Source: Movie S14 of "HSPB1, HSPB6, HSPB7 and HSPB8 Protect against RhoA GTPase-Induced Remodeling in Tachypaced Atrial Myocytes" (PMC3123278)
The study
The authors use HL-1 cells, a mouse atrial myocyte line, as a culture model of atrial fibrillation. They pace the cells electrically at a normal rate (1 Hz) or a fast rate (4 Hz, "tachypacing") and test how small heat shock proteins (HSPB1 to HSPB10) affect calcium transients, RhoA activity and F-actin.

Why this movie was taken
It belongs to a set testing whether the effect of other HSPB members depends on the cells' own HSPB1. These cells were treated with siRNA against HSPB1 for 5 days, transfected with human HSPB6 one day before pacing, then tachypaced at 4 Hz for 8 hours. A mock-treated HSPB6 movie is the counterpart. Green is Fluo-4, a calcium dye (brighter when calcium rises). Single panel, live spinning-disk (Nipkow) confocal, 40x objective, 37 °C; the methods say recordings were made during 1 Hz stimulation. The caption gives 2 ms between images; whether this holds for the 200 movie frames is unsure. No clock or scale bar.

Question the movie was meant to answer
What do calcium transients look like after tachypacing in HSPB6-transfected myocytes treated with HSPB1 siRNA?

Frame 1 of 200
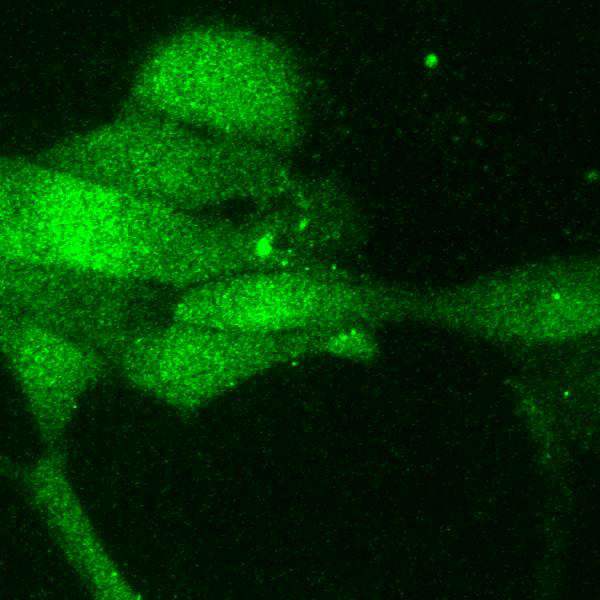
These HL-1 atrial myocytes form a small, partly connected island, with cell bodies packed side by side and tapered processes reaching toward neighbours. In working atrial myocytes, each paced depolarisation opens L-type channels, the entering calcium triggers ryanodine receptors to empty the sarcoplasmic reticulum, and SERCA and the sodium-calcium exchanger then clear the cytosol; gap junctions help neighbours fire together. Sustained fast pacing is known to shrink this transient, as in atrial fibrillation, partly through loss of L-type current and damage to the contractile and actin scaffold. Here the cells have had 8 hours at 4 Hz with HSPB6 added and their own HSPB1 targeted by siRNA, so the test is whether HSPB6 can preserve the transient without normal HSPB1 levels.

At this moment Fluo-4 is diffuse through the cell bodies, with no wavefront or localised release evident. Some cells are much brighter than those touching them, but Fluo-4 is not ratiometric, so dye loading and cell thickness could explain this as well as higher calcium. The brighter centre of several cells is probably the thick perinuclear region, and the compact puncta are probably trapped dye or debris. One frame cannot separate rest from a transient; only a rise and fall within the same cell will.

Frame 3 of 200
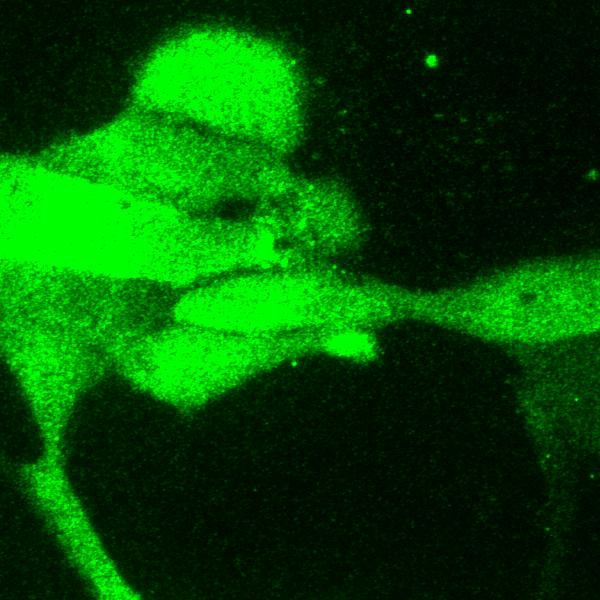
The myocytes are on the upstroke of a calcium transient. Fluo-4 rises through the whole island within two frames, including the thin processes and the more distant elongated cell, while the bright spot outside the cells stays steady, so this is not a change in illumination. The increase is stepwise and nearly simultaneous, with no front crossing the sheet. That fits field pacing triggering L-type entry and ryanodine-receptor release in every cell at once, although fast gap-junction spread would look the same at this sampling.

In the lower-left tapered cell, the rounded centre stood out at first but the surrounding cytoplasm has now caught up. The centre is probably the nucleus, where calcium commonly lags because it enters from the cytosol.

These treated cells can therefore still release calcium after tachypacing. Amplitude cannot yet be judged, since the brightest cells are saturated and neither a peak nor a decay has appeared. Two frames at 2 ms would also be unusually fast for this rise, so the true interval is probably longer.

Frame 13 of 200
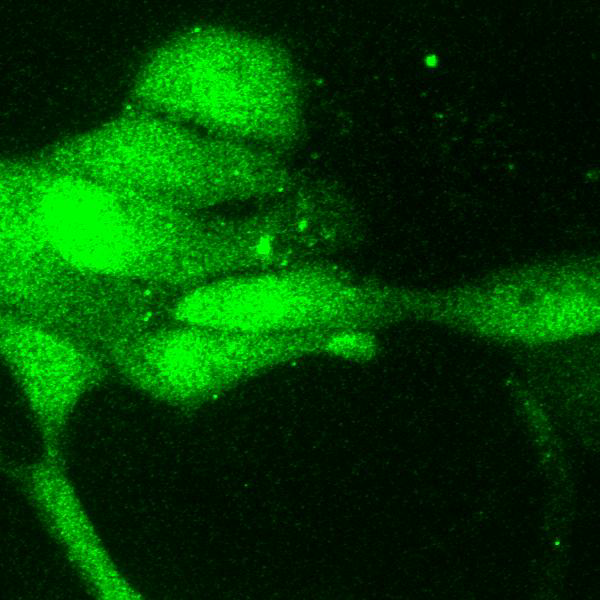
The myocytes have passed the peak and are now clearing calcium. Fluo-4 holds high for the first few frames, then falls across the island, while the spot outside the cells stays steady. The rise was abrupt and the fall is slower, as expected when release ends and SERCA and the sodium-calcium exchanger take over; these images cannot apportion their roles. Decay is uneven: the rounded lobe at the island's right edge dims early, while neighbours stay bright longer.

In the brightest cell, the surrounding cytoplasm fades and leaves a sharply bright oval, probably the nucleus. Its slower fall would fit calcium leaving mainly through the nuclear envelope, although saturation hides its true time course. Puncta persist as the cytosol dims, favouring trapped dye over calcium release. The narrow gap between cells also lengthens, perhaps as contraction relaxes.

Release and removal therefore both work here, but preservation by HSPB6 needs the counterpart movies. Decay within 20 ms would be implausibly fast, again arguing against 2 ms per movie frame.

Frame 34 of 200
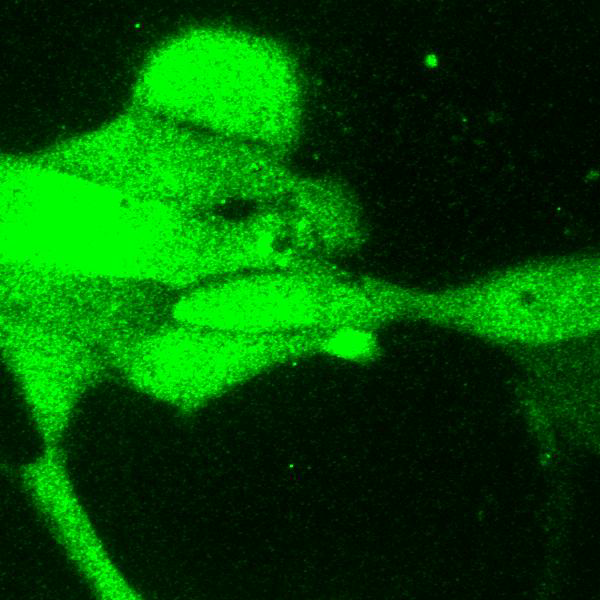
The myocytes finish clearing the first transient, rest, and then fire again together. Fluo-4 falls quickly at first and then flattens, as expected when pumps and exchangers slow near resting calcium. Between frames 31 and 34 it jumps throughout the island, including the thin process and the dim right-hand lobe, so the sarcoplasmic reticulum has probably refilled enough for another large release. No cell visibly fires between beats, arguing against spontaneous waves here.

The slit between cells becomes slightly smaller with the new rise, and nearby puncta shift by less than their own width. Shortening is probably present but small, and passive pulling by neighbours or glare from brighter cytoplasm could contribute.

The bright oval persists through rest. Slow nuclear clearance could leave nuclear calcium high between beats, as in rat ventricular myocytes [PMC6373492], though thickness or more dye probably contributes.

About 30 frames separate the upstrokes. At 1 Hz that means roughly 33 ms per frame; 2 ms would imply about 17 Hz.

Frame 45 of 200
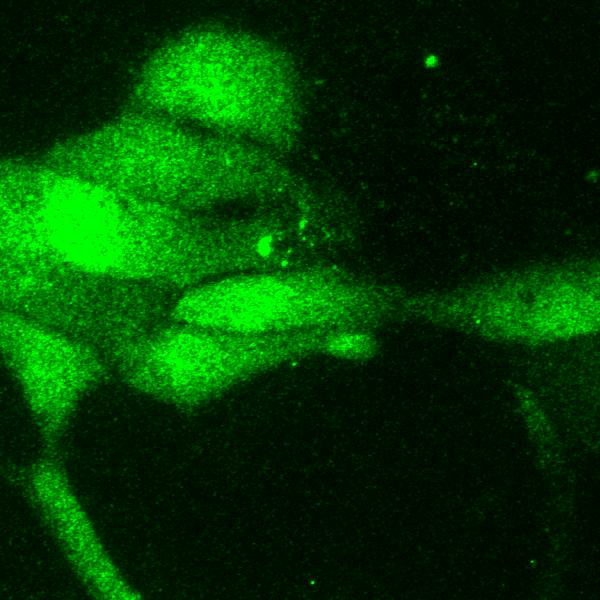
The myocytes clear their second transient much as they cleared the first. Fluo-4 tops out about four frames after the rise begins, then falls throughout the island, including the thin processes, without a second release. The rounded lobe at the island's edge again fades ahead of its neighbours: its transient lasts about six frames at half height, against roughly ten for the island. Its proportional rise is among the largest here, so a weak release does not explain the early fade; faster removal is more likely, helped perhaps by a high surface-to-volume ratio.

The elongated cell at the far end is a cleaner test of nuclear lag because it is not heavily saturated. It was nearly even near the peak, but now its centre outshines its edges about twofold. Thickness alone should keep that ratio fixed, so slower nuclear clearance is probable.

The slit is slightly larger again as calcium falls, in keeping with relaxation. The small knob beside the spindle-shaped cell dims too, so it behaves like live cytoplasm, unlike the persistent puncta.

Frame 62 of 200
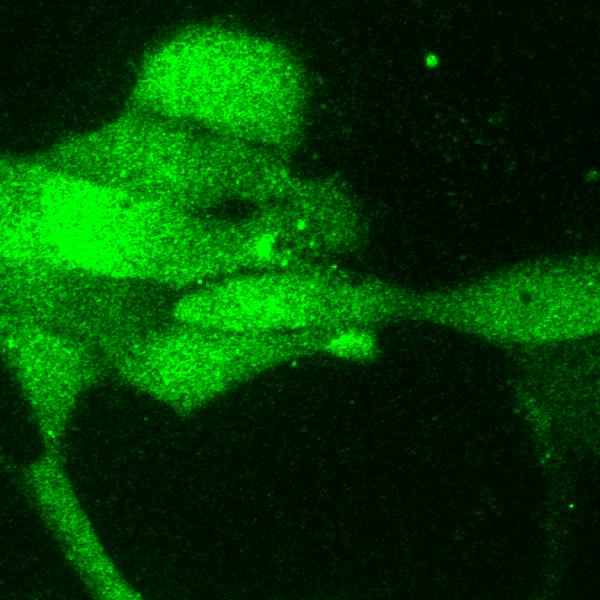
The myocytes complete their second recovery and fire a third time. Fluo-4 drifts down to a low resting level by about frame 53, then begins to lift around frame 61 and climbs throughout the island by frame 62. The edge lobe, nearly invisible at rest, reappears with its neighbours, and the faint, flat cell beside the elongated one brightens too. The edge lobe's release is therefore not failing on any of these beats.

The rises pass their halfway points near frames 2, 32 and 62, evenly spaced, which fits each stimulus capturing the cells and the sarcoplasmic reticulum refilling in time, with no extra or skipped beat seen. In cells that do not saturate, such as the edge lobe and the neck beside the spindle cell, the first two peaks are nearly equal, so release shows no sign yet of alternating in size.

The spindle and elongated cells become more even as their cytoplasm brightens faster than their centres. Together with the centre-bright decay, this strengthens the case for nuclear calcium lagging in both directions. The slit shrinks slightly again, so some contraction probably follows release.

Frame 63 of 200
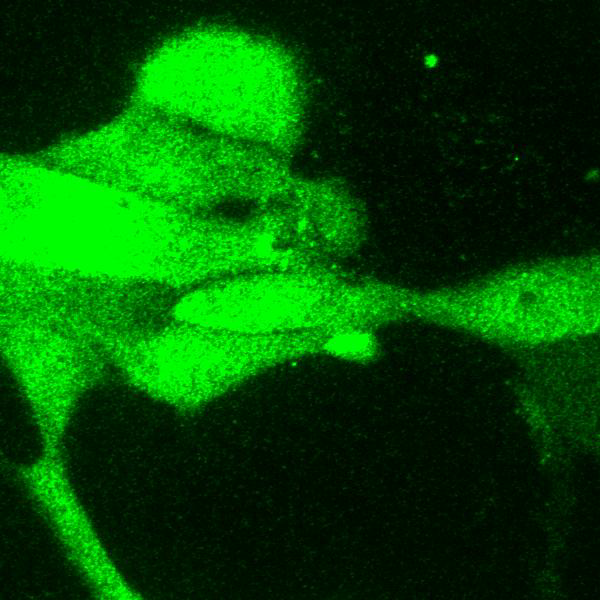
The myocytes are still releasing calcium faster than they remove it, so the third transient had not peaked at frame 62. In one further frame, Fluo-4 rises strongly in every cell body, the thin process and the knob, while the spot outside the cells shows no matching rise. No front is seen crossing the island. If the interval is about 33 ms, as the pacing suggests, a rise spread over more than one frame is reasonable for triggered sarcoplasmic reticulum release.

Contraction probably starts during this rise: the slit becomes slightly smaller and nearby puncta shift by a fraction of their width. The sharper outlines of the edge lobe and knob can come from brightness alone.

In the cell below the spindle, the centre approaches saturation, but the cytoplasm around it is gaining proportionally faster, so the cell is becoming more even. That fits calcium rising in the cytosol ahead of the nucleus. Saturation has swallowed the brightest cell and much of the spindle cell, so their peaks cannot be compared with earlier beats.

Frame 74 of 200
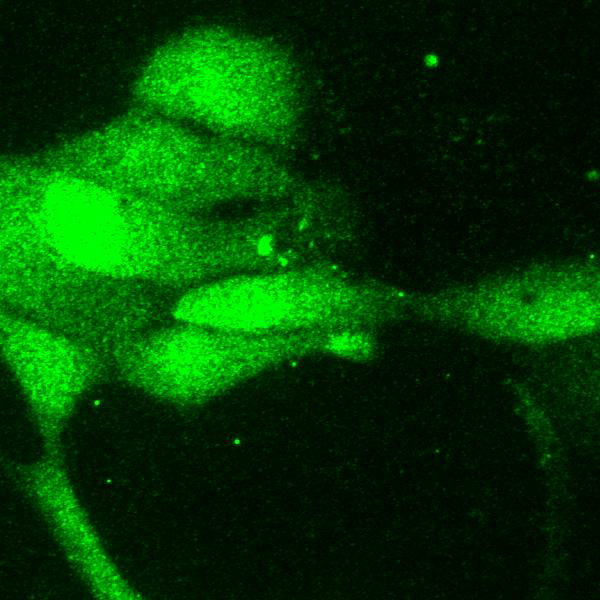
The myocytes pass the third peak and switch to net calcium removal. Fluo-4 tops out near frame 65 and is falling by about frame 67, and the island dims steadily to frame 74 without a second release; the apparent high shelf comes partly from a regular imaging flicker and partly from saturation. If frames are roughly 33 ms apart, calcium takes about 130 ms to rise and is past half recovered by frame 74.

The edge lobe is already well faded by frame 69 while its neighbours remain bright, as on both earlier beats. The knob, saturated near the peak, is now dim and patchy, while the rounded centres of the spindle cell and the cell below it stay bright. The knob shows no nucleus-like oval, so its faster loss fits cytoplasm clearing ahead of nuclei, although its small volume and thinness could also contribute. The elongated cell becomes centre-bright again too.

The slit enlarges slightly as the cytosol dims, in keeping with relaxation. Three beats now share this sequence, and in unsaturated cytoplasm their heights agree closely, supporting stable release and removal; the saturated cells cannot be compared.

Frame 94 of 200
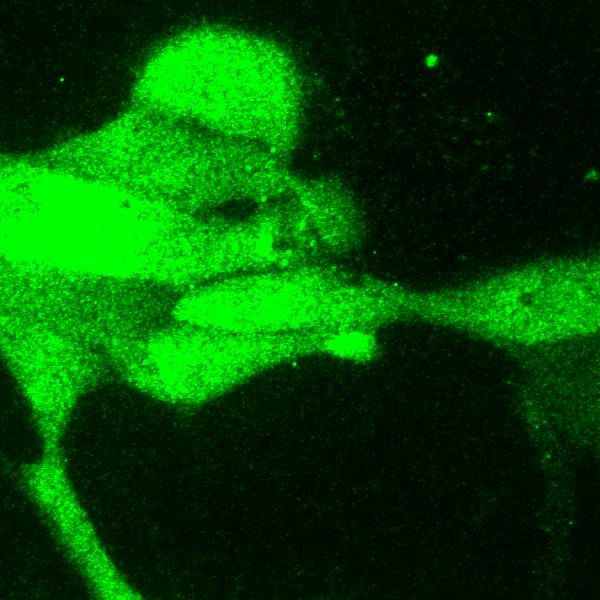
The myocytes finish their third recovery and fire a fourth time. Clearance slows as Fluo-4 nears its low around frames 84-90, then calcium begins to rise faintly by frame 91 and strongly by frame 94 in every cell body, the thin process, the knob and the edge lobe. Upstrokes about 30 frames apart on all four beats fit regular pacing with one-to-one capture, and no cell fires between beats.

The bright oval loses intensity through rest and drops out of saturation by about frame 86, so slow nuclear clearance is probably part of its persistence. At frame 91 its border blurs as the surrounding cytoplasm brightens, as expected if release begins in the cytosol and the nucleus follows.

By frame 94 the slit is slightly smaller, so some contraction probably accompanies this release too; the edge lobe's sharper outline may simply reflect its calcium rise. Triggered release is reliable over four beats, but preservation by HSPB6 still needs the counterpart movie.

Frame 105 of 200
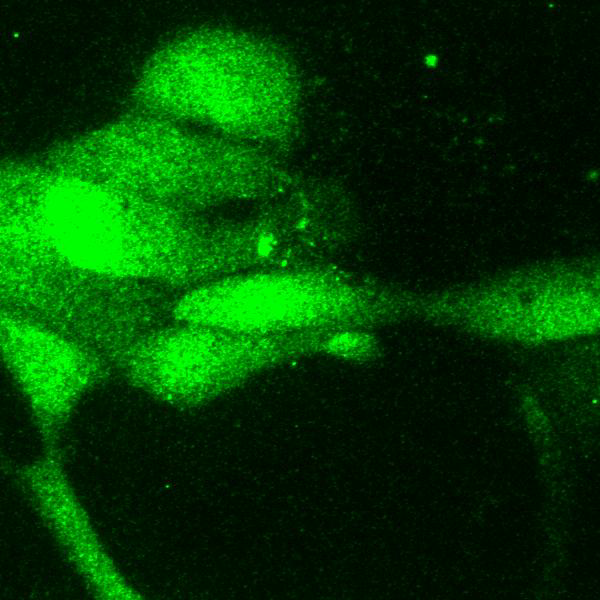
The myocytes reach their fourth calcium peak near frame 95 and have turned to net removal by about frame 97, with no second release; the brief dip at frame 98 belongs to the regular imaging flicker. The edge lobe is again first to fade, and the knob falls from saturation to a dim remnant by frame 105.

This beat gives a clearer view of nuclear lag. During the rise at frame 94, the tapered cell's centre is only modestly brighter than its tip, and the neck joining the spindle to the elongated cell is well lit. By frame 105 the neck and surrounding cytoplasm have dimmed, yet the spindle's centre stays bright and the tapered cell's centre stands out about two and a half times above its tip. Fixed thickness or dye loading would not reverse this balance, so slow nuclear exchange is the likelier cause.

A thin strip beside the flat cell becomes easier to see as that cell dims. The strip itself hardly changes brightness, so it holds dye without a calcium transient and is simply unmasked. The slit has begun to enlarge as calcium falls, in keeping with relaxation.

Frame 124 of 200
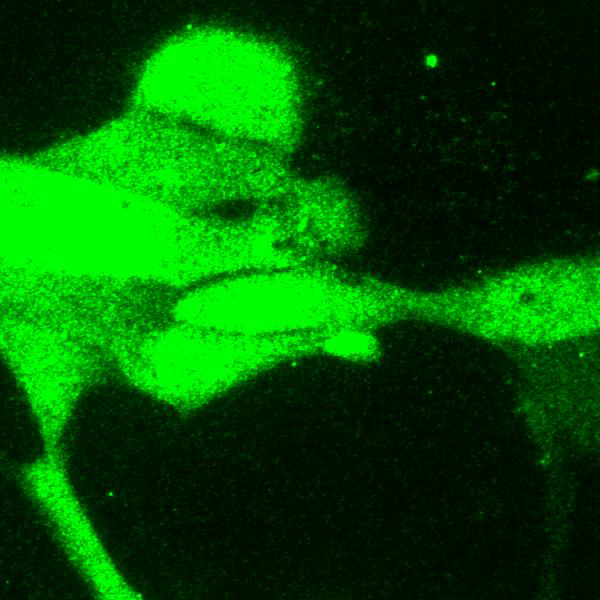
The myocytes finish clearing their fourth transient and fire a fifth. Fluo-4 sinks to its low near frame 118, starts up faintly by frame 121 and surges in every cell by frame 124. The upstroke again comes about 30 frames after the last, so stimuli probably still capture the cells one-to-one; no cell fires in the gaps, giving no sign of spontaneous sarcoplasmic reticulum release at rest.

At frame 121 the cytoplasm around the brightest oval is already rising and blurring its border. By frame 124 the tapered and elongated cells look nearly even, again consistent with calcium rising in the cytosol before the nucleus.

The slit shrinks slightly, as expected for a small contraction. The thin strip persists through rest and is lost from view as the flat cell's cytoplasm brightens around it. Because its own signal stays nearly constant, it is probably dye held in an unresponsive margin or remnant rather than cytoplasm taking part in the beat.

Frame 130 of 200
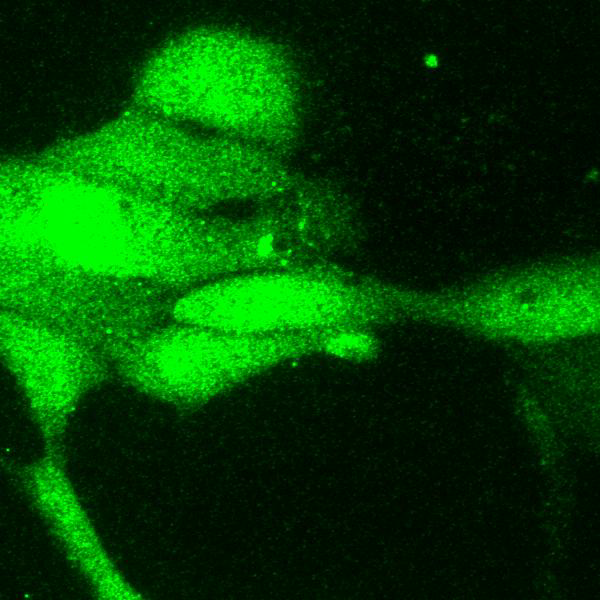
The myocytes pass their fifth peak and cross from release to net calcium removal. Fluo-4 peaks near frame 125 and is already declining by about frame 127, then falls steadily in every cell to frame 130, with no second release; the shoulder near frame 128 is imaging flicker. This turnover comes about four frames after the rise begins, much as on the earlier beats, so the balance of release and removal keeps a similar schedule each time.

The edge lobe leads again, fading by about frames 126-127 while the rounded cell above it is still bright. The neck joining the spindle and elongated cells dims while the spindle's centre stays bright, and the brightest cell's oval emerges as its surroundings leave saturation; both fit cytosol clearing before nuclei, although clipping exaggerates the oval.

The strip beside the flat cell shows again as that cell's cytoplasm dims, supporting a fixed structure that calcium signal masks. The slit has barely changed over these few frames, so it says little about the timing of relaxation.

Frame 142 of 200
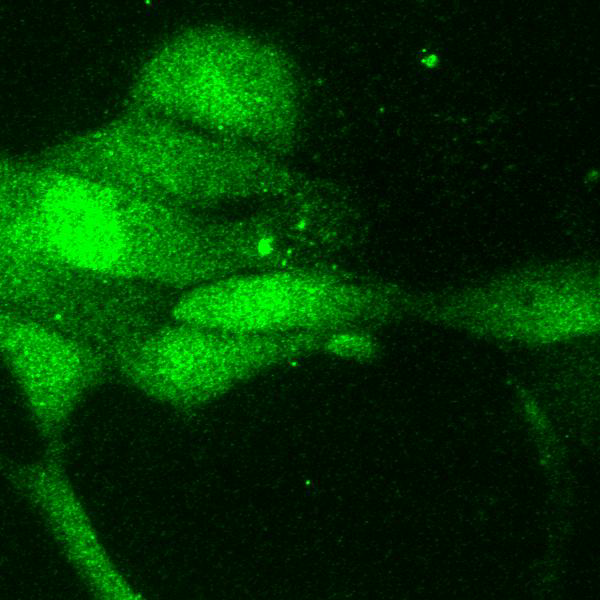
The myocytes move through the main decline of their fifth transient as calcium removal outpaces any remaining release. Fluo-4 falls smoothly across the cell bodies, thin process, knob and neck between frames 130 and 142. The small rebounds at frames 132, 136 and 140 occur in all cells together and recur every four frames, so they are imaging flicker rather than new release.

The brightest cell's oval stays near saturation while its cytoplasm dims, and only near frame 142 does it become grainy, consistent with its probable nucleus clearing last. In the elongated cell too, the centre keeps gaining on its edge until it is more than twice as bright, again as expected if the nucleus lags the cytosol.

The slit is slightly larger than at the peak, so the cells are probably relaxed. A small dark, dye-excluding spot in the elongated cell, perhaps a vacuole, becomes hard to see as its surroundings dim. Its depth relative to them hardly changes over the beat, so this gives no evidence of a focus shift and does not weaken the test of nuclear lag.

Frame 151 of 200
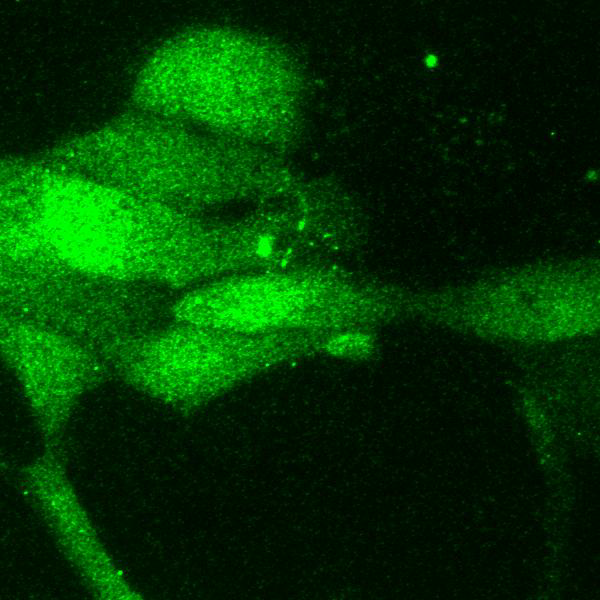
The myocytes reach the end of their fifth recovery, and by frame 151 a sixth release is probably just beginning. Fluo-4 changes little beyond flicker through about frame 150, as expected when removal nearly balances leak into the cytosol. At frame 151 the brightest cell's cytoplasm lifts and blurs the oval's border, the neck beside the spindle cell fills in, and the edge lobe reappears faintly. This comes about 30 frames after the fifth upstroke, so one-to-one capture probably continues.

The elongated cell's centre is dimmer than at frame 142, even as cytoplasm elsewhere starts to brighten. Flicker would move both together, so nuclei probably finish draining as the next cytosolic rise begins.

The slit shows no clear change yet, so contraction cannot be judged at this point. The elongated cell's dark spot is easier to see by frame 147, before any clear calcium rise, which fits a permanent structure whose visibility depends on noise.

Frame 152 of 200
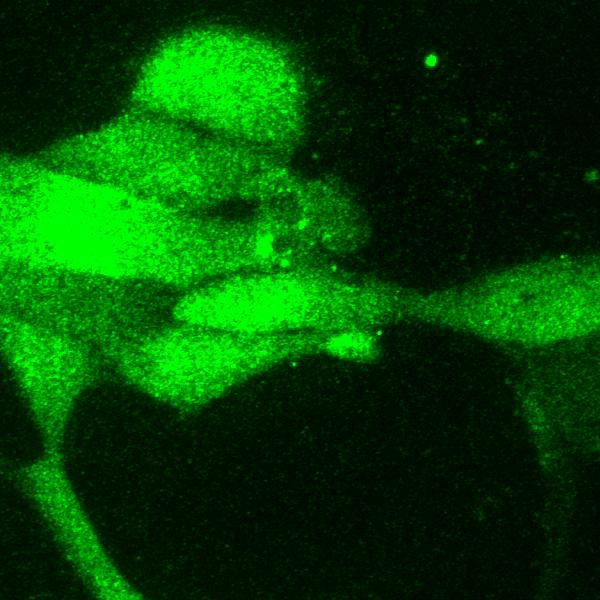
The myocytes commit to their sixth release, confirming that the faint lift at frame 151 was a true upstroke. In one frame Fluo-4 climbs in every cell body, the thin process, the neck, the knob and the flat cell, while the spot outside the cells shows no matching rise. No front crosses the island. Near-synchronous triggering of sarcoplasmic reticulum release remains the best reading. The spacing from the fifth upstroke again fits one-to-one capture.

Contraction is probably starting, but it is small. The slit looks a little smaller, and the edge lobe gains a rounded outline mainly because its calcium rises. Several puncta beside the lobe blur or vanish as the cytoplasm around them brightens; they move by only a fraction of their width, so masking explains most of this. They fit trapped dye rather than local calcium release.

The elongated cell's dark spot stays visible through the rise, so it is probably a lasting dye-excluding structure. The brightest cell's cytoplasm is now saturating alongside its oval, hiding nuclear timing there.

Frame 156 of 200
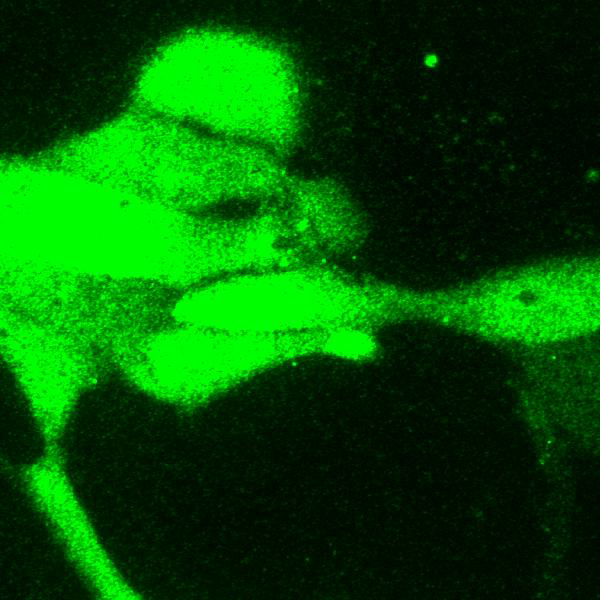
The myocytes have reached the top of their sixth transient, where removal begins to match release. Fluo-4 climbs steeply from frame 152 to 154 and tops out near frame 155; the apparent pause at 154 and gain at 156 come from the regular imaging flicker, so there is no second release. At roughly 33 ms per frame, the rise lasts about 130 ms, though dye buffering probably slows it.

The edge lobe peaks at about frames 154-155 and is already lower by 156, while its larger neighbours are only levelling off, so its early fade on previous beats comes mainly from faster removal after a near-simultaneous rise.

The elongated cell, fairly even at frames 153-154, is beginning to favour its centre by 156, and the cell below the spindle saturates at its centre. This fits the cytosol turning over before the nucleus, though clipping contributes. The elongated cell's dark spot sharpens as its surroundings brighten, confirming that it excludes dye; it lies at the border of the bright oval seen in earlier recoveries, so a vacuole is a fair guess. The slit stays slightly reduced, in keeping with some contraction.

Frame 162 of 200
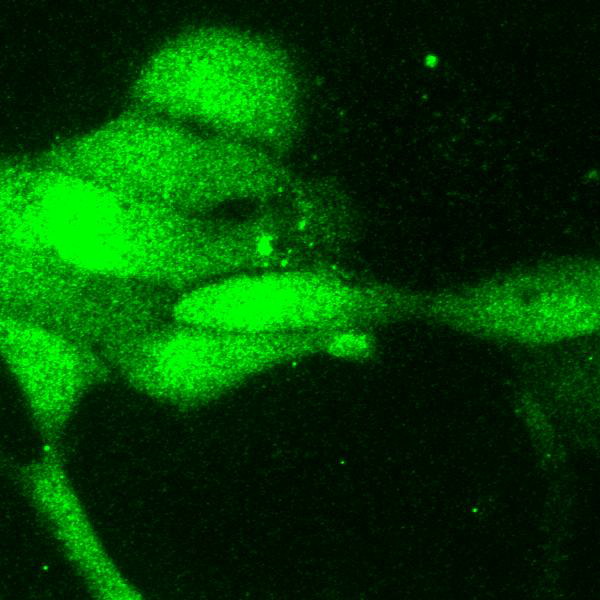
The myocytes are in net calcium removal on their sixth beat. Fluo-4 falls in every cell from its peak near frame 155 to frame 162. The small rebound at frame 160 occurs everywhere at once, in step with the regular imaging flicker, so it is not a second release. The turnover comes about four frames after the rise begins, as on earlier beats, so release and removal keep a similar schedule.

The edge lobe has largely faded by frame 159 while the rounded cell above is still bright, matching its brief transient. The knob and neck dim while the spindle's centre stays saturated, and the brightest cell's oval emerges as its cytoplasm leaves saturation, again consistent with nuclei clearing late.

The elongated cell's dark spot looks fainter as its surroundings dim and lies beside the brightest region, which is probably the nucleus. The slit enlarges only slightly and gradually, so the movie cannot say clearly whether mechanical relaxation leads or trails calcium removal.

